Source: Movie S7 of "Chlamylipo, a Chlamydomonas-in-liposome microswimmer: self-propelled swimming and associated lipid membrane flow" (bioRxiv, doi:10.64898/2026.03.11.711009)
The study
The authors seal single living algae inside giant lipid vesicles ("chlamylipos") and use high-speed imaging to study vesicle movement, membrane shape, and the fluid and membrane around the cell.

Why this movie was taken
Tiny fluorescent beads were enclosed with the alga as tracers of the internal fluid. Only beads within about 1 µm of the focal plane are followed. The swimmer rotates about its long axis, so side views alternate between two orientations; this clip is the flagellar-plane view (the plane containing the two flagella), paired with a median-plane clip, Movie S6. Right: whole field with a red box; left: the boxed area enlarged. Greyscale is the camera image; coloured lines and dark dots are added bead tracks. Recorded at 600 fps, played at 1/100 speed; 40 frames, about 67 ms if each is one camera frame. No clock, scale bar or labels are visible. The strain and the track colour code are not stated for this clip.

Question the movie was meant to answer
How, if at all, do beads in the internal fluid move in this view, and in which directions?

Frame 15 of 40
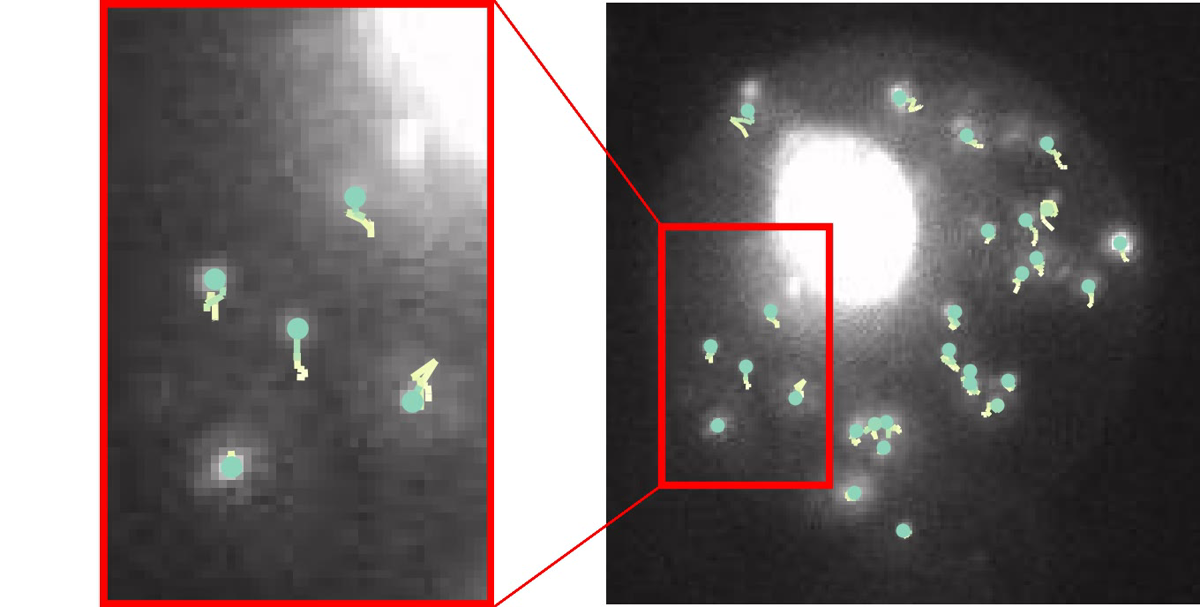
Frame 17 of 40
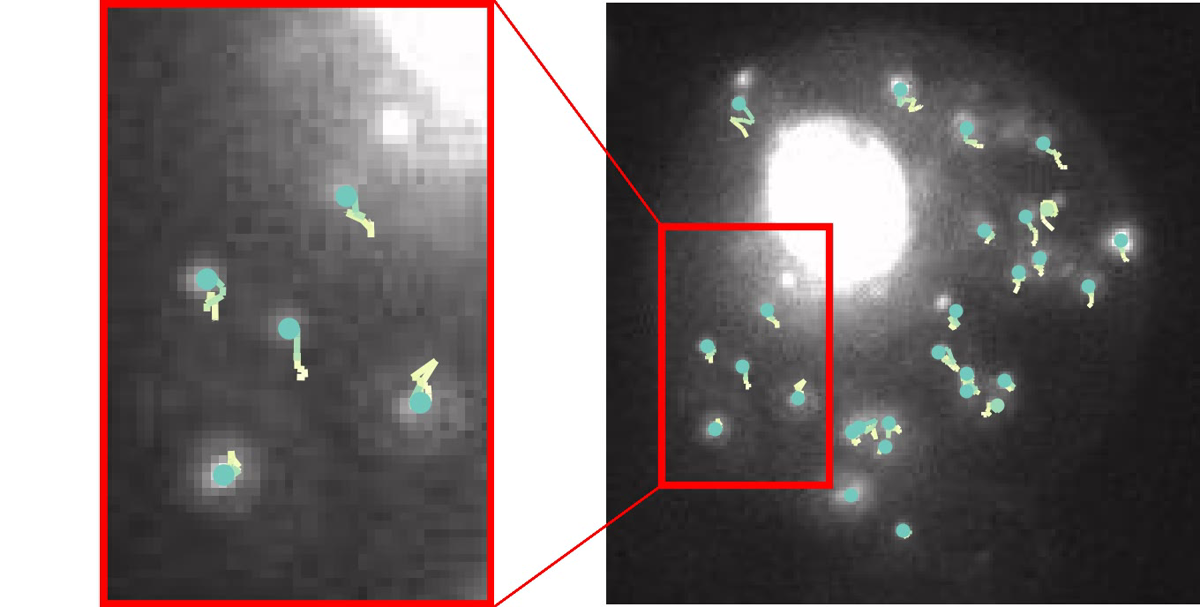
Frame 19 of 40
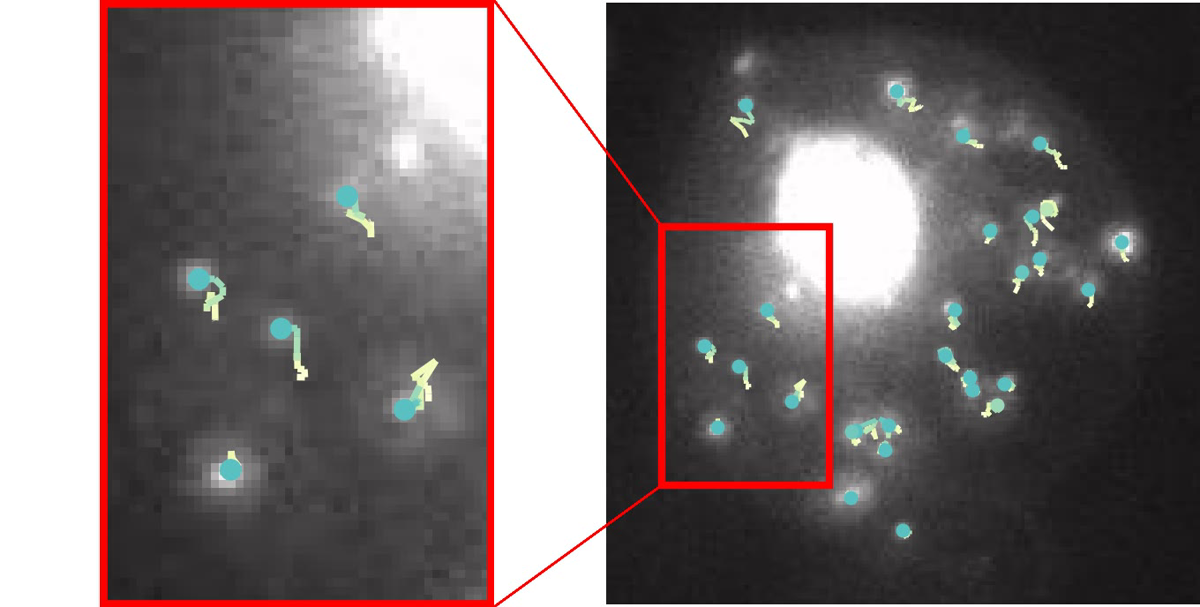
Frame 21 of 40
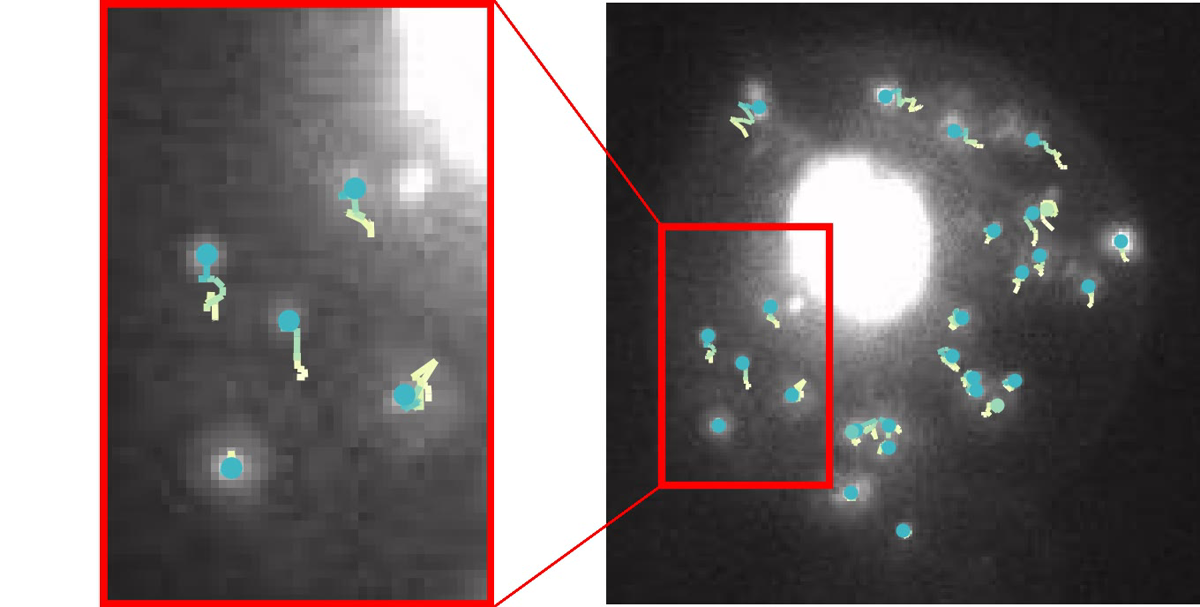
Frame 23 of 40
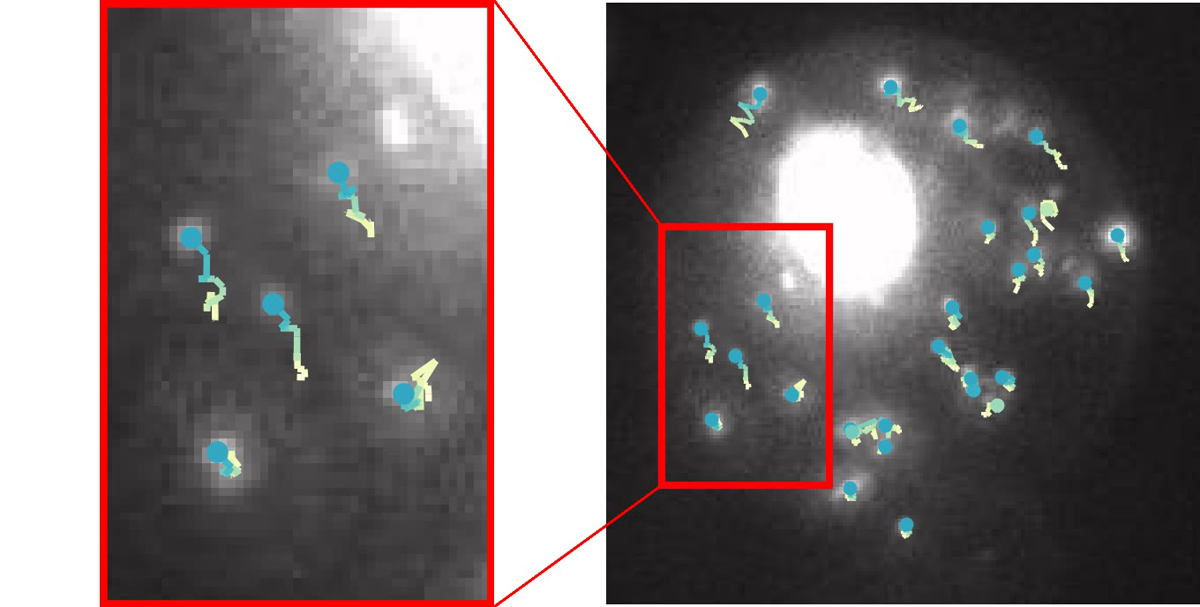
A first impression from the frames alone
Beads nearer the vesicle edge drift faster than beads nearer the body. Seen: the outermost enlarged bead ends with a track about twice as long as that of the bead nearest the cell, and the notes find the same order on the other flank. Known: fluid at a stationary no-slip wall must stop, whereas a lipid bilayer can flow in its plane. Inference: either the mean-flow maximum lies between body and membrane, where a flagellar tip may sweep, or the membrane is carried along. Membrane flow would couple the swimmer to the outside fluid and could help the vesicle move.

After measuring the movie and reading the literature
Outer beads in the vesicle move faster
In one lipid bubble driven by a trapped alga, beads near the bubble's skin drift faster on average than beads deeper inside, and most do not stop at the skin, which fits a fluid skin being carried along, something the paper already shows in other bubbles.

An alga sealed in a lipid vesicle stirs the fluid around it. The first reader noticed that, in the enlarged flank, the outermost drifting bead travelled about twice as far as the bead nearest the cell, and suggested either a flow maximum swept by a flagellar tip or a membrane carried along.

The decisive test cannot be run: no movie combines internal beads with a membrane marker or a rigid membrane. And Movie S7 alone does not establish the trend. Across 18 beads it is not significant (rho = -0.38, p = 0.12), and one bead closer to the membrane hardly moves. Beads further forward are also faster.

The two-bead difference itself is real: 1.8-fold in the drawn tracks and 60 against 31.5 um/s in the unmarked footage found in Movie S8. S8 repeats the cycle in the same vesicle, and there a modest average trend appears. Speed falls with depth in 5 of 5 forward phases, significantly in 3 of 5; the outer bead is faster in 80 of 95 position-matched pairs. Pooled, the fall is 2.8 um/s per um (CI 1.5 to 4.0) and survives removal of S7's phase. Two of three backward phases mirror it; the one overlapping S6 does not.

Does the fluid stop at the skin? In 9 of 11 windows the outermost beads exceed 24 um/s, against 2 of 24 windows for beads outside the vesicle. But one bead cluster gives 5 of those 11, rear-cap beads were excluded and some were nearly still, and the edge is known only to about 1 um. A mobile membrane is the better explanation, about 70%; a maximum just inside the membrane remains possible. Fig. 3 shows flagella touching the membrane, while Fig. 4 draws this view with flagella near the midline. I first thought both flanks reversed together; a direct test did not support this (r = 0.25, shift p = 0.33).

The paper, whose text and Fig. 4 were fetched early alongside measurements, already argues that internal flow drags the membrane. It shows moving lipid domains in other chlamylipos and nearly still ones in a cell-free liposome, and credits propulsion mainly to membrane deformation. Membrane flow driven from within a vesicle is also known for a spinning particle.

What is left is a rough depth profile in one vesicle, consistent with the authors' own explanation. Beads and lipid domains imaged in the same vesicle, with a gel-phase control, would test the cause.

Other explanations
(1) Speed maximum just inside the membrane, swept by a flagellar tip (about 15%). For: the bins peak at 2.5-5 um (46 against 35 um/s; 55 against 29 at |z| < 6 um), and Fig. 3 shows flagella reaching and deforming the membrane. Against: errors overlap, the peak beads sit further forward, the peak vanishes with the edge 4 px further in, and Fig. 4 sketches this view with flagella near the midline.
(2) Axial position instead of depth: contributes (+1.2 um/s per um, CI 0.5 to 1.9), but depth survives adjustment and 80 of 95 matched pairs agree. It can explain much of the single two-bead comparison.
(3) Drag by the cell body: distance from the body predicts speed in 1 of 6 windows; a minor part is possible.
(4) Different focal depths: cannot be tested in one plane; some beads have defocus rings.
(5) A few adherent or clustered beads drive the outer bin: one cluster supplies 5 of 11 windows; the other six still average 26 um/s (Mann-Whitney p = 0.006 against outside beads, repeated beads and different frames, so indicative only).
(6) Stationary wall: would need the outermost fluid to approach zero; not favoured by 9 of 11 windows, but a thin unresolved layer within about 1 um cannot be excluded.

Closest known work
Nearest: PMC13333194 (opened, passages), the published version of the source paper: same system and same explanation. Left as new: only a rough depth profile in one vesicle. PMC12931262 (opened, passages): a rotating magnetic particle in a giant vesicle drives internal flow and local membrane flow, faster nearer the particle; same principle, different driver, membrane markers rather than bead profile. PMC7892747 (opened, passages): theory of a squirmer in a droplet with continuous flow at the interface. PMC9407364 (abstract only): bacteria propel vesicles through membrane tubes.

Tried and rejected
Edge fit on the S7 overlay failed (residual 13 px); S8 fit used instead (about 1 px). S7-only tests were not significant. Whole-flow reversal of both flanks together, claimed in my first draft from a check, failed a direct test (r = 0.25, shift p = 0.33) and was withdrawn. Outside beads were meant as a still control but are themselves moving and often defocused (laboratory speeds 0-39 um/s), so they set a conservative floor, not a noise measurement. Oscillation peak was 6.4 Hz by my measure, not the paper's about 4 Hz; not pursued. One tracked spot at top left had no bead under it by an approximate mapping.

